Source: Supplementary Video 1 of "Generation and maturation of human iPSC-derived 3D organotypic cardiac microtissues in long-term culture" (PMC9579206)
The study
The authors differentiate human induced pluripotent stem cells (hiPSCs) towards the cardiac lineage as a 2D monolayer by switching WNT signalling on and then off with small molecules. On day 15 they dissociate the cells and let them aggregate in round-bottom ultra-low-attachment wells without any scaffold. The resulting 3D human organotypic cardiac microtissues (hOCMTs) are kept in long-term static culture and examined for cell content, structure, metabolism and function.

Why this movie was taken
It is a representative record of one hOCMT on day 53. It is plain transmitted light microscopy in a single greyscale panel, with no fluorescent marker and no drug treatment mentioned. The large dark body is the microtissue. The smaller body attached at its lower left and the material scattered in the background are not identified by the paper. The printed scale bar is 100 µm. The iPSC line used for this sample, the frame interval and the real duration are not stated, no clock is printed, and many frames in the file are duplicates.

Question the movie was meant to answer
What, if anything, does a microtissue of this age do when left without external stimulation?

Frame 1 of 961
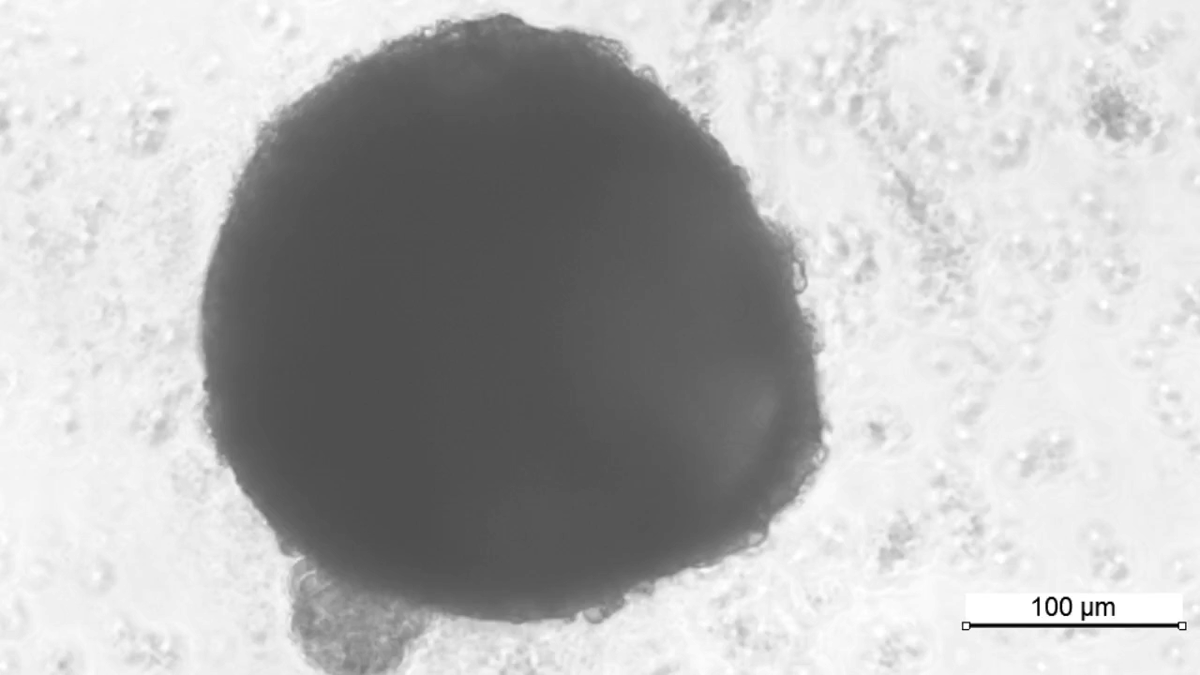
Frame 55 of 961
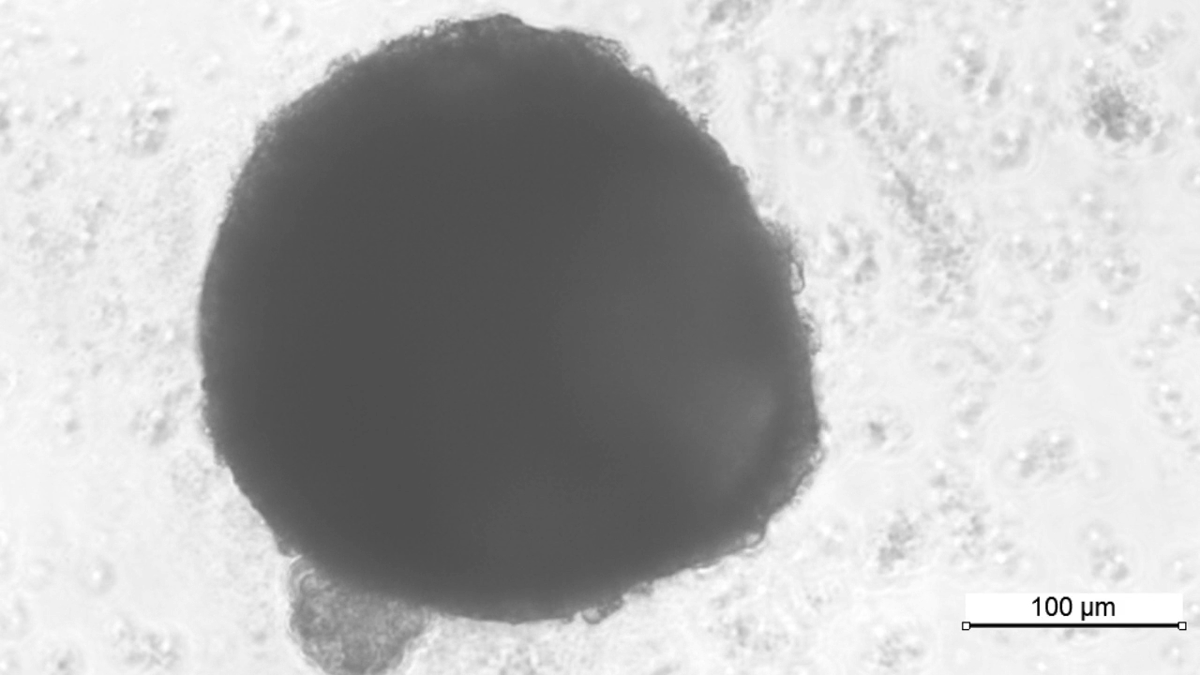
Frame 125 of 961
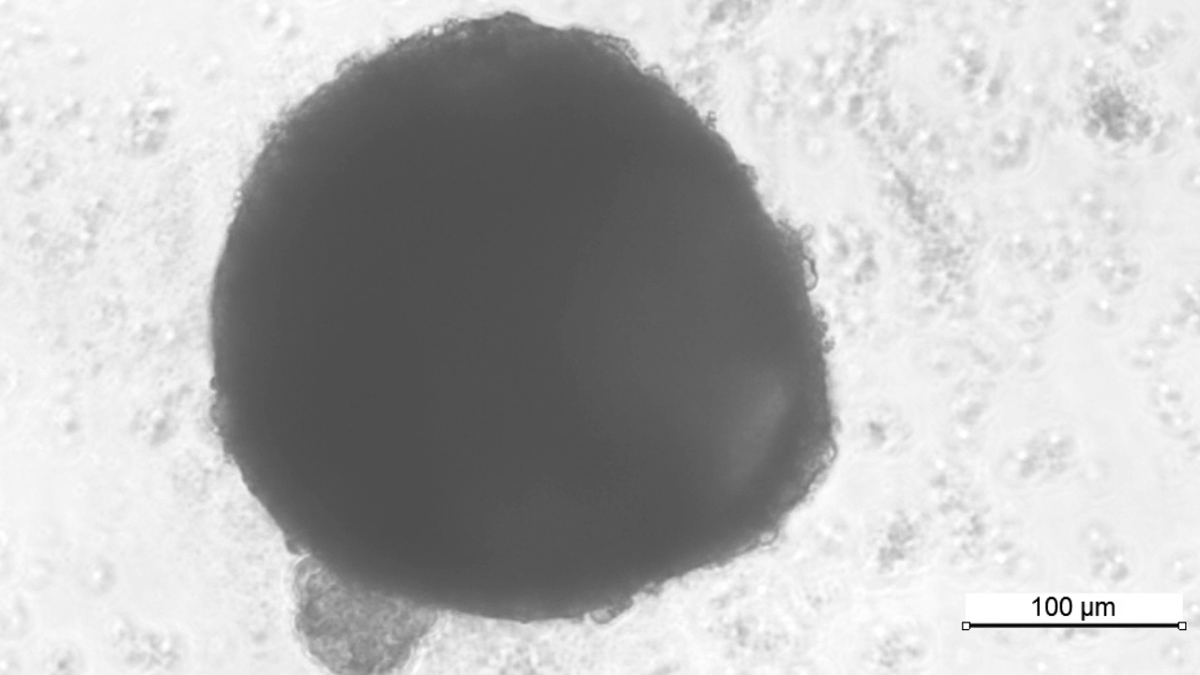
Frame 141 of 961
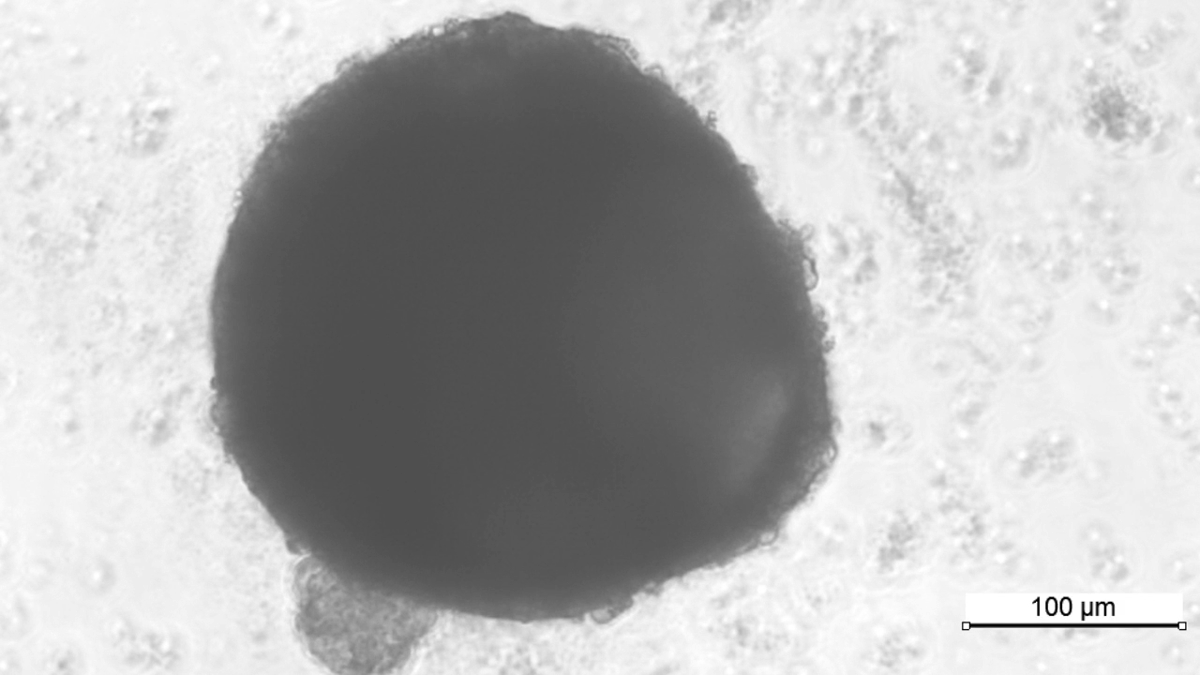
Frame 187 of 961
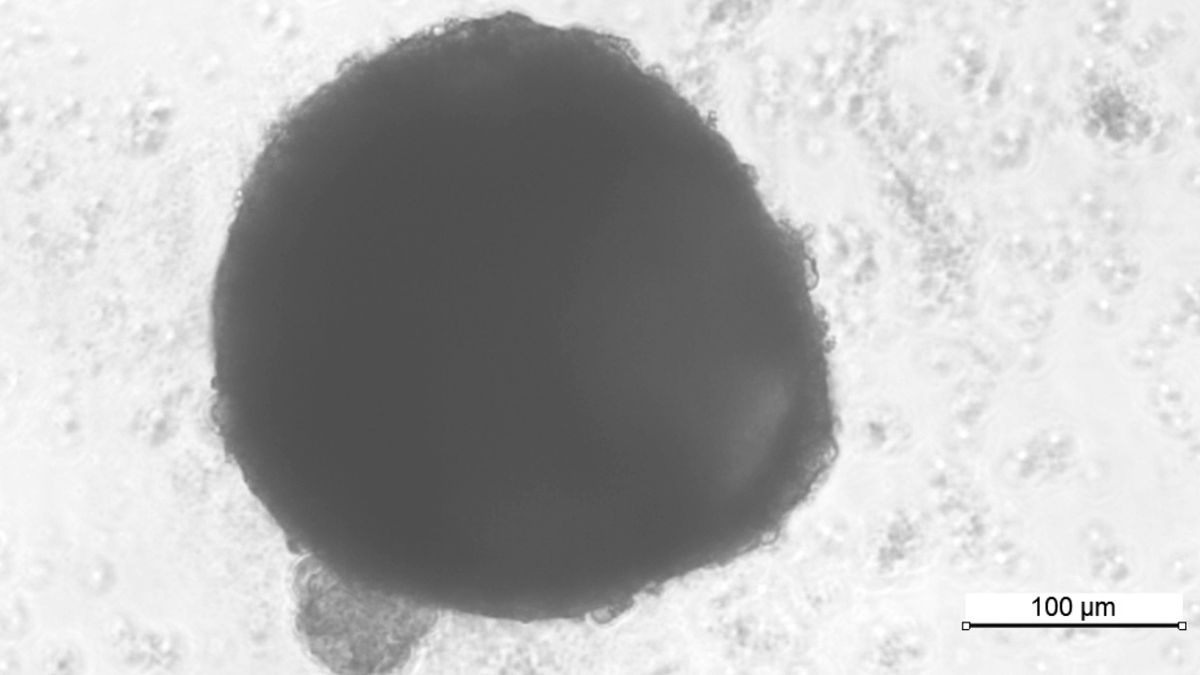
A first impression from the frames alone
Unpaced, clock-like full-size beating at day 53, with no missed, extra or weak beats. Nineteen full strokes are logged, 44–56 file frames apart (mean about 49). Set against one fixed period, the logged stroke times stay within about 10 frames throughout, and the error does not build up. That is about one distinct image (typically eight frames), so the apparent variation may be mostly sampling. The rest position (277, 329, 773, 961) and the displaced position (243, 433, 729, 796, 933) of the same rim cell repeat to within about 1 µm by eye. This suggests one dominant pacemaker and all-or-none recruitment through electrical coupling, rather than competing foci. The steadiness is seen. The pacemaker and coupling are inferred, because voltage and calcium are not imaged and real time is unknown.

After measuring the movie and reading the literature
Steady heart-tissue beating, but filmed too coarsely
One 53-day-old lab-grown human heart tissue beats 19 times at a steady pace, as the paper's own traces of similar tissues show, but the film is too coarsely sampled to prove clock-like precision, and one untreated sister film shows uneven beating at full strength.

The question is what a day-53 heart microtissue does when nothing drives it. It beats. Rim tracking gives 19 of 19 upstrokes, about 48.9 file frames apart, while the background stays still and no images recur. The motion belongs to the tissue and the first reader's count is right. Both flanks move the same way, by about 6.8 and 13.6 px, so the body shortens and is also dragged sideways.

'Clock-like' is not shown. The file holds 111 distinct images, about 5.5 per beat. If display times are exact, a perfect clock does not reproduce the 3.25-frame residual in any of 400 simulations; irregular display delays of up to eight frames are needed. The interval correlation also leans toward some real variation. On the other side, a regular sister movie passed through the same sampling gives residuals of 3-8% of the period, against 6.6% observed. Interval CV could be anything up to about 10-12%. 'No weak beats' holds only to 10-20%, and small extra beats could fall between images.

The cause is untested: no voltage, calcium or drug test exists for this tissue. In 9 of 9 images caught rising, from 8 of 19 beats, the side rims lead the bottom and the bottom leads the top. One stable starting site would do this, but so could shape or tethering, and the small lobe does not keep a fixed place. A single pacemaker and gap-junction coupling remain inferred, though Cx43 is stained in these tissues.

Sister movies weaken the reader's argument. Video 9, a day-53 control, is near-metronomic (CV 1.5%); Video 3 has CV 8%; Video 4, an untreated control, has CV 22%, yet its peaks vary by 1.8%. Its beat width varies by 3.1% and no frame is duplicated, so capture is not at fault. Full-size beats therefore do not imply a regular pacemaker, and steady timing appears in only one of three well-sampled beating movies. Verapamil Video 8 shows no beats, so the method can return a negative.

The paper already reports spontaneous, coordinated beating for months and plots regular untreated traces, without interval statistics. Interval variation of iPSC-cardiomyocyte aggregates and spheroid limit cycles are published with better signals. The finding is real, ordinary and in the source paper. What is left is one uneven but full-size recording of seven beats, of a kind already described in aggregates.

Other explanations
1. Near-perfect clock (CV below 2%): allowed only if images are shown with irregular delay near 8 frames; Video 9 emulation fits. About 35%.
2. Modest real variability (CV 3-10%) partly masked by sampling: fits residual, lag-1 correlation and interval SD; sister movies reach 8% and 22%. About 60%.
3. Aliasing of a faster beat: periods near 4 frames fit nearly as well (phase dispersion 0.20 v 0.18). Against: irregular holds and a fast rise with a multi-image relaxation in the same order each beat. About 3%.
4. Stage motion, loop or splice: against, background still and no repeated images. About 1%.
5. Several foci alternating: against, same rim order in 9 of 9 rising images and no alternans; but 11 of 19 beats have no strictly rising image. About 7%.
6. Passive transport without contraction: against, flanks move by different amounts. Verapamil stops beating in a sister tissue, not tested in this one. About 1%.

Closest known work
Nearest: PMC9579206 (opened), same tissues, spontaneous coordinated beating with regular plotted traces; left over here are interval statistics and the uneven control.
PMC6403385 (opened): inter-beat intervals of spontaneously beating hiPSC-CM aggregates (day 30-70) on electrode arrays, called erratic and environment-sensitive. So uneven beating in such aggregates is already known; differs in being electrical and plated.
PMC12900431 (opened): hiPSC-CM spheroids as oscillators at 0.33-1.26 Hz with a strongly attracting limit cycle, by optical voltage imaging, which this movie lacks.
PMC5618030 (opened): video tracking of iPSC cardiac organoids about 250 µm across, beating over four weeks, baseline 30 bpm.
PMC6773847 (abstract only): beat-rate variability of hESC/hiPSC cardiomyocytes under antiarrhythmic drugs.
PMC13134431 (abstract only): pacemaking by mutually entrained oscillators.

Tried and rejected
My first draft put the CV ceiling at 6-8%; further simulation raised it to 10-12%. My first draft also listed 10 mid-upstroke images; a strict rising-limb rule gives 9, four of the earlier ten not qualifying because the next image is not clearly later on the rise. Image number as clock: fits worse (slack 1.0 image, about 8.7 frames, v 3.8 frames). Loop search: none. Alternans: none. Day-107 Video 2: intervals 38-74 frames but too sparse to interpret. First emulation in a check miscounted missed beats; replaced in a check. Automatic peaks in verapamil Video 8 are noise (PC1 2% of variance). Frame rate unknown, so no bpm for Video 1.

